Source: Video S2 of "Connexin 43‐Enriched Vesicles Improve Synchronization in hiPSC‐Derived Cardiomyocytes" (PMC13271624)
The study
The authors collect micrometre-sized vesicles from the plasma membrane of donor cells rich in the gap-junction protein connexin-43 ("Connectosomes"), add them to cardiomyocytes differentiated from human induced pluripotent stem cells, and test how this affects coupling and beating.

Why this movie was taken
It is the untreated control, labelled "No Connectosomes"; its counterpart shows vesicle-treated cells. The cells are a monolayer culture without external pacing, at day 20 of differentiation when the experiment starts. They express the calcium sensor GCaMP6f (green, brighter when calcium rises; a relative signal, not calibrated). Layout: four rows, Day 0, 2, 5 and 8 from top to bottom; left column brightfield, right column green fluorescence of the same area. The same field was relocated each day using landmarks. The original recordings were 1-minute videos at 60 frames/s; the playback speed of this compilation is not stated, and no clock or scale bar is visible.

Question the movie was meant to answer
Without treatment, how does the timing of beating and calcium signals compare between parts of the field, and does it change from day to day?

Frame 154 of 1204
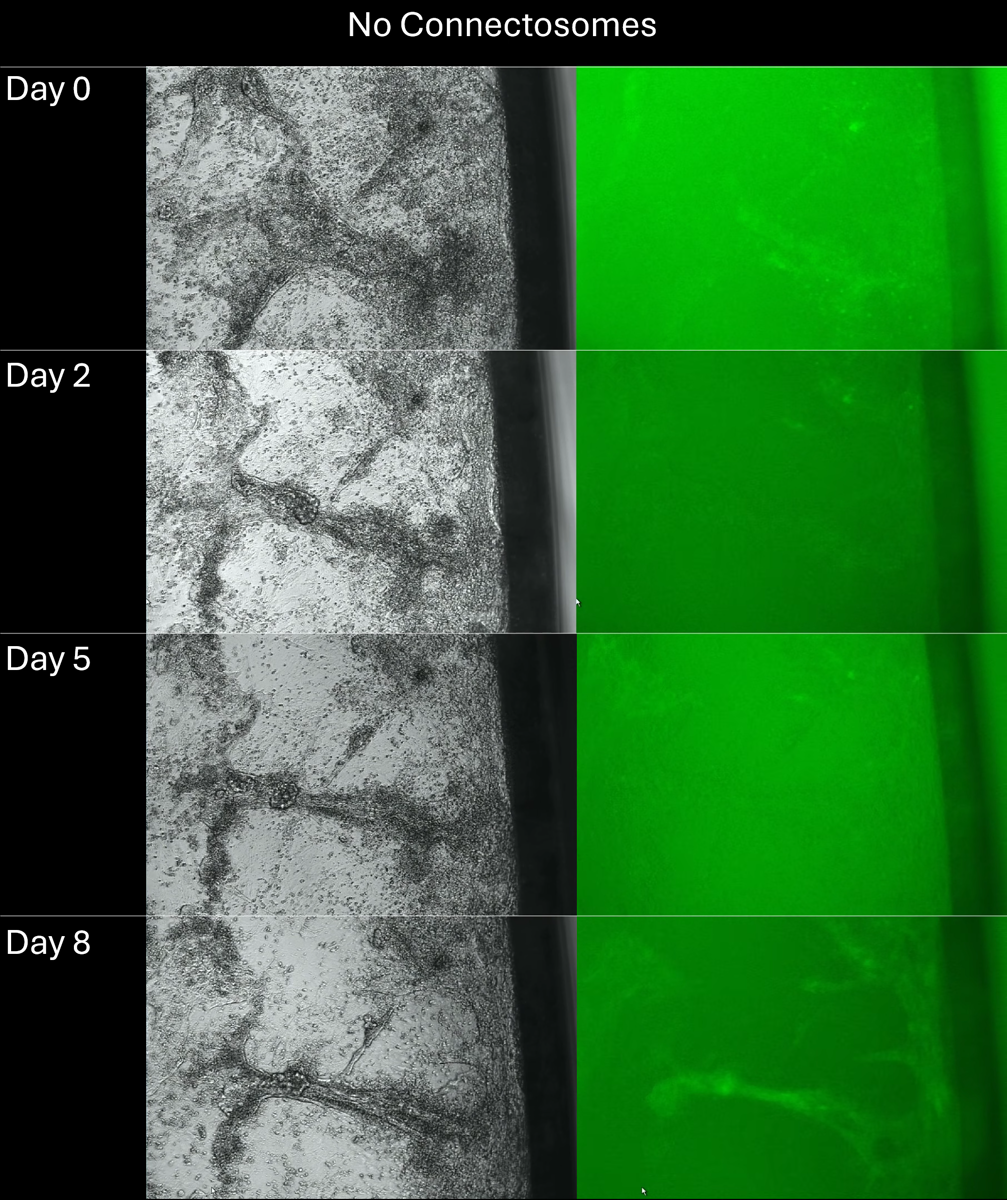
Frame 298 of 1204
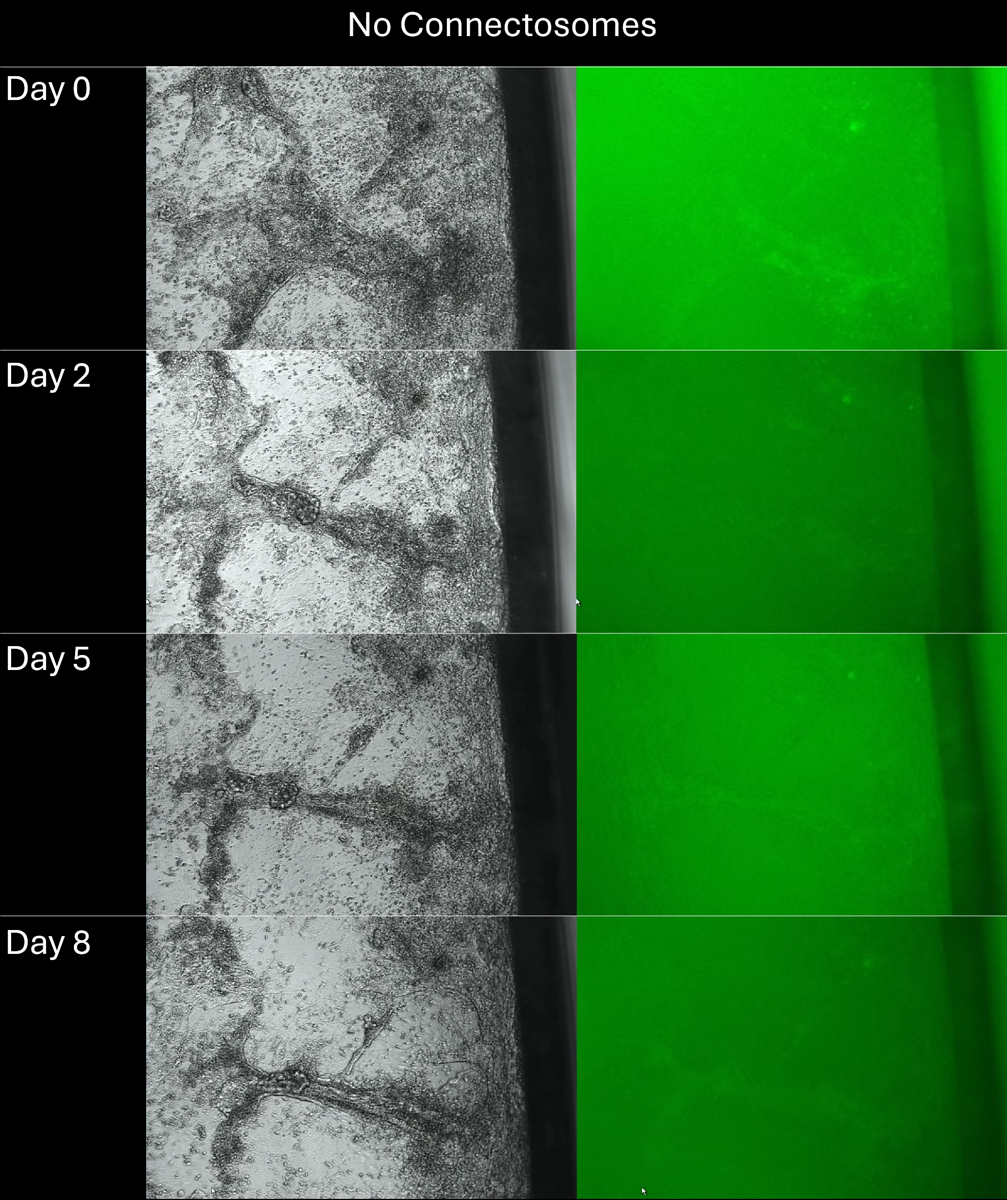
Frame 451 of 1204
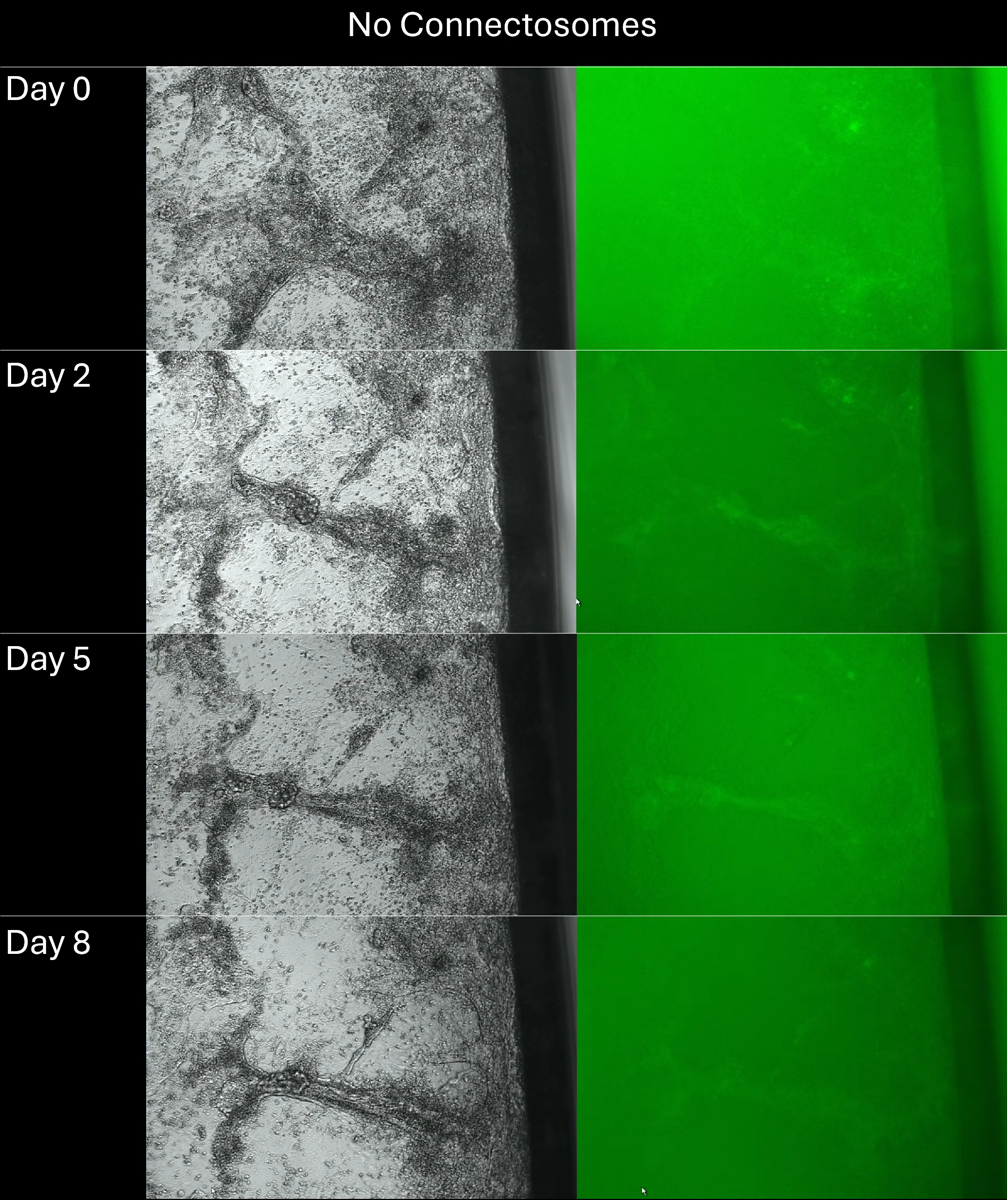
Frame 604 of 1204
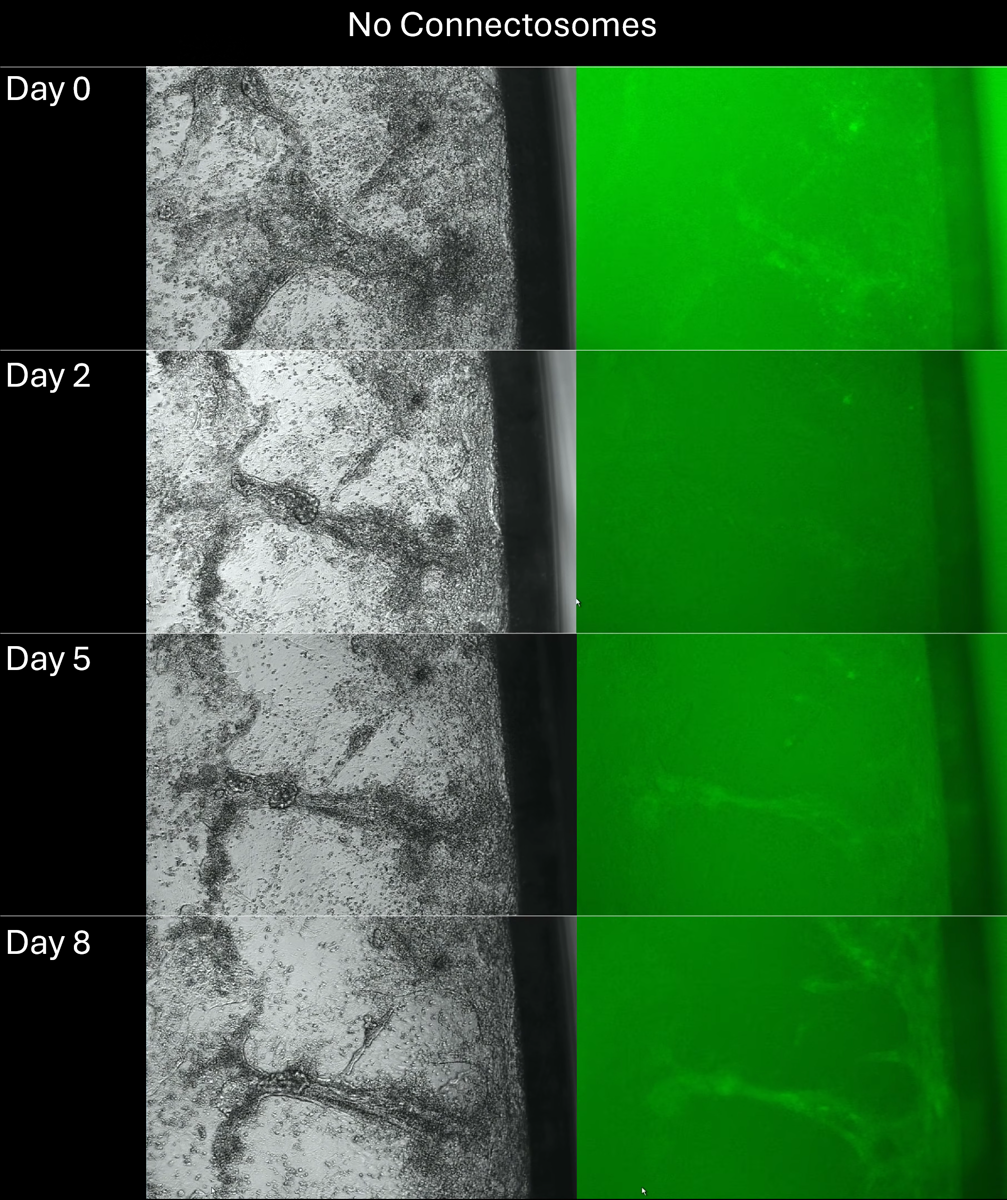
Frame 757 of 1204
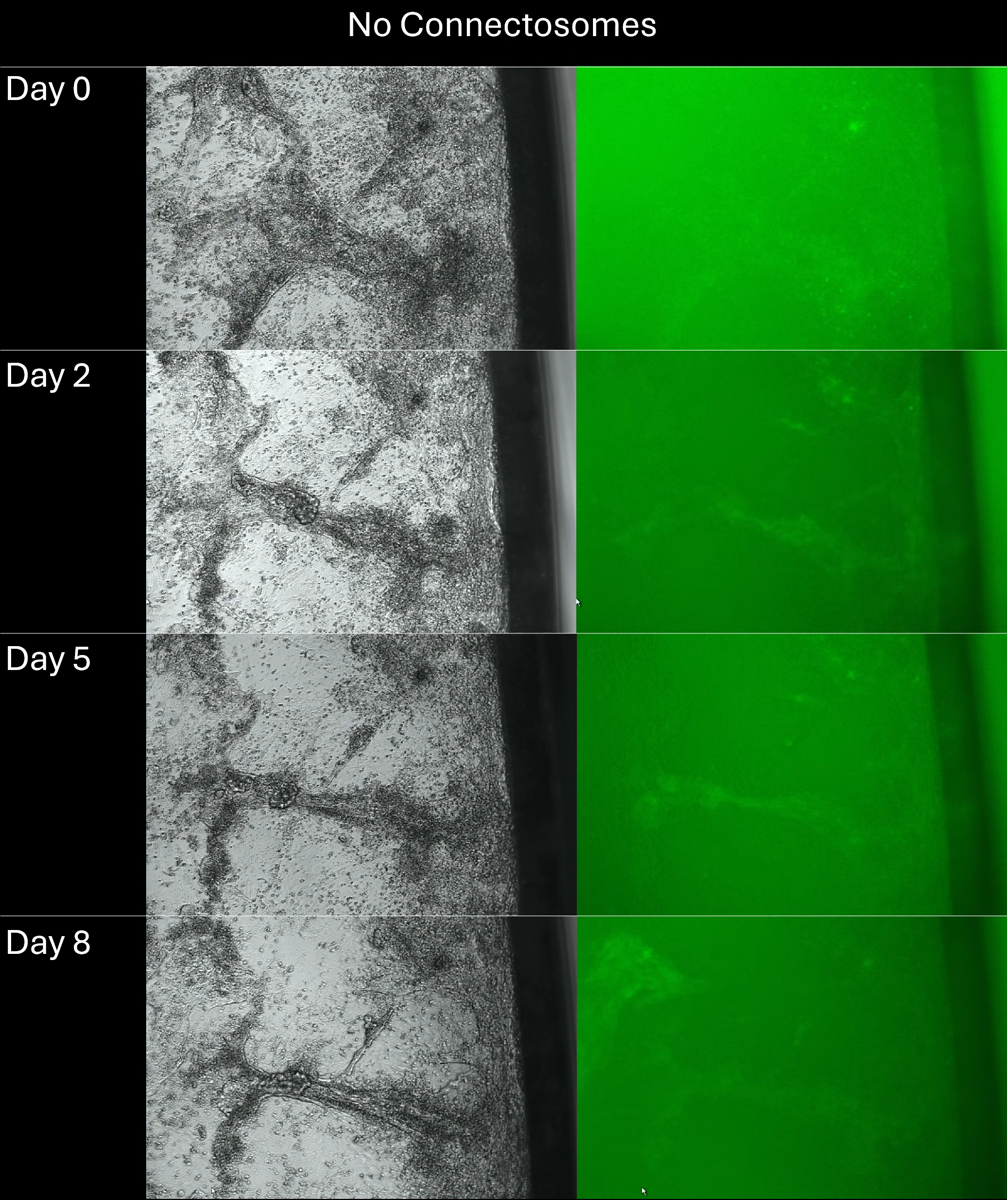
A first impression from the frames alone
The far cluster leads the rest of the network by a long, nearly fixed lag of about 40 frames. Seen: in all six beats the cluster's GCaMP6f rises while the network is at rest, and the upper branches, wall band and then cord rise as the cluster fades (for example 104 to 154, 344 to 379, 550 to 585, 757 to 791, 963 to 997, 1169 to 1204). The notes measure a lag of 38 to 43 frames while intervals range from about 194 to 218. The last cluster beat is early and the network is early by nearly the same amount, which two free-running pacemakers would not readily do. The spread within the network takes only a few frames, so the delay sits at one place. Inference: a weak bridge outside the field charges a large tissue slowly, or the cluster's pull or its relaxation triggers the network mechanically. A shared hidden driver also fits.

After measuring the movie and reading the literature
Two untreated heart-cell patches beat in step, delayed
In the one untreated field shown, on day 8, a patch of heart cells fired before its neighbouring network in all 12 beats measured, by a nearly constant delay of about a fifth of a cycle, so here "unsynchronized" describes a delay and need not mean independent beating.

What is untested comes first: nothing was perturbed, voltage was not imaged and the route lies outside view, so cause and direction are inference. The count is one field.

On Day 8 of this untreated control, calcium rises in a cluster far from the wall, and about 43 frames later in the upper branches and wall band, then the cord. This holds in 6 of 6 fluorescence beats (lags 42-47). Brightfield, a separate recording with a shorter interval, gives 6 of 6 more, with lags of 39-41 frames to the wall band. Together that is 12 of 12 beats with no detectable drift.

The limits are real. The image refreshes about every six frames. The first reader's argument, that both tissues came early together on the last beat, rests on one interval, and an unseen cut there cannot be excluded. A shuffle test of locking gives p = 0.07 in fluorescence and 0.026 in brightfield. Two brightfield clips loop, Day 8 at 1141 and Day 5 at 943; the Day 8 beats used come before that.

No front crosses the visible gap. The cord's left end is visibly moved by the cluster, yet motion there starts after the wall band. This weakens, but does not exclude, a mechanical trigger.

Earlier days are mixed. On Day 0 the two tissues had different intervals, which suggests that both can pace themselves. On Day 5, 10 of 11 cluster beats in fluorescence fell 7.1 +/- 1.2 frames before every second upper-branch beat (p = 0.0002), but brightfield drifted (p = 0.27) and the lower wall band was not locked (p = 0.76). Day 2 is ambiguous, including six late brightfield beats with alternating lags.

I favour phase locking of two weakly coupled pacemakers, about 63%. In that case a long lag need not be conduction time. A passive weak bridge, mechanical coupling, a hidden driver and coincidence remain.

Video S1 shows no such lag in 1 of 1 other movie, but was nearly simultaneous before treatment, so it says nothing about the treatment.

The paper calls this movie irregular and unsynchronized. Its peak-arrival spread cannot tell a constant lag from independence; Figure 5a, from another field, includes a region whose phase does change. The nearest opened paper reports a 102 ms step delay across a fibroblast spheroid (PMC5929561). What is new is this single case. A longer Day 8 recording in which the lag drifts would refute it.

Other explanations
1. Delayed conduction through a weak bridge outside the field into a large tissue (about 13%). For: the delay falls between two tissues; the wall band and branches start at about +43 and the cord slightly later, so entry does not appear to be across the visible gap. Against: different rhythms on Day 0 suggest the network is itself automatic. If playback were 60 frames/s real time (not stated), the lag would be about 0.7 s, against 102 ms across a fibroblast spheroid (PMC5929561). Untested.

2. Mechanical triggering (about 9%). For: cluster contraction moves tissue at the cord's left end at 12-36 frames, before the network fires. Against: in brightfield at 30% threshold the wall band starts at 40 and the cord at 50. In GFP the wall-to-cord difference is only about one refresh. Distant stretch or whole-cycle mechanical entrainment is not excluded; blebbistatin is needed.

3. Hidden common driver outside the field (about 10%). Fits Day 8, and on Day 5 a driver at the branch rate would fit. Needs a wider field.

4. Coincidence of two free-running pacemakers (about 5%). For: twelve beats, regular rhythms, GFP shuffle p = 0.07. Against: two recordings, no drift. Needs longer recordings.

5. Loop or splice: loops are real in brightfield, but do not create the lag; an undetected GFP cut could make both tissues' last interval short together and so remove the first reader's main argument.

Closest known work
NEAREST: PMC5929561 (opened): heart spheroids joined through a fibroblast spheroid; action potentials crossed with a step delay of 102 ms (26 of 35) or were blocked (9 of 35). Same: two myocyte masses with one localized delay. Differs: known bridge, and shorter delay if this movie is in real time.

PMC12787915 (opened): a newly attached cell follows every second monolayer wave with a significant delay as contacts form. Same: independent, then 2:1 with delay. Differs: single cells, paced, within hours.

PMC3123623 (opened): two cardiomyocytes joined by fibroblasts synchronize with 0.7-11 ms delay and sometimes lose synchrony.

PMC8313529 (opened): spheroid pairs not in contact synchronize through compressed plates; supports the mechanical rival in principle.

PMC5797104, PMC3919711: seen in search only, not opened.

Phase locking of coupled heart pacemakers is established knowledge; no primary paper on it was opened.

LEFT AS NEW: one untreated human stem-cell field with a near-constant lag of about 0.2 cycle, which the paper labels unsynchronized.

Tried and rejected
Simultaneous brightfield and fluorescence: rejected, beat times differ.
Early Day 5 brightfield beats near 943 as biology: rejected, clip loop.
Lag dependence on preceding interval: r = -0.95 in GFP, +0.54 in brightfield, five points each; opposite signs and below refresh resolution, so not used.
Fixed phase against fixed time: cannot be separated (0.207 and 0.204 of the interval, different readouts).
Visible conducting bridge: a small strand right of the cluster tip rises soon after the cluster (about +6), but no progressive front crosses the gap.
Half-rise upper-branch onsets gave a false crossing at frame 422; 20% onsets used.
Corrected from my first draft: GFP distant-match maximum is 0.25, not 0.17; cord delay is 0-6 frames; the Day 5 brightfield test used a wall-band region; non-significant shuffle tests are now listed.

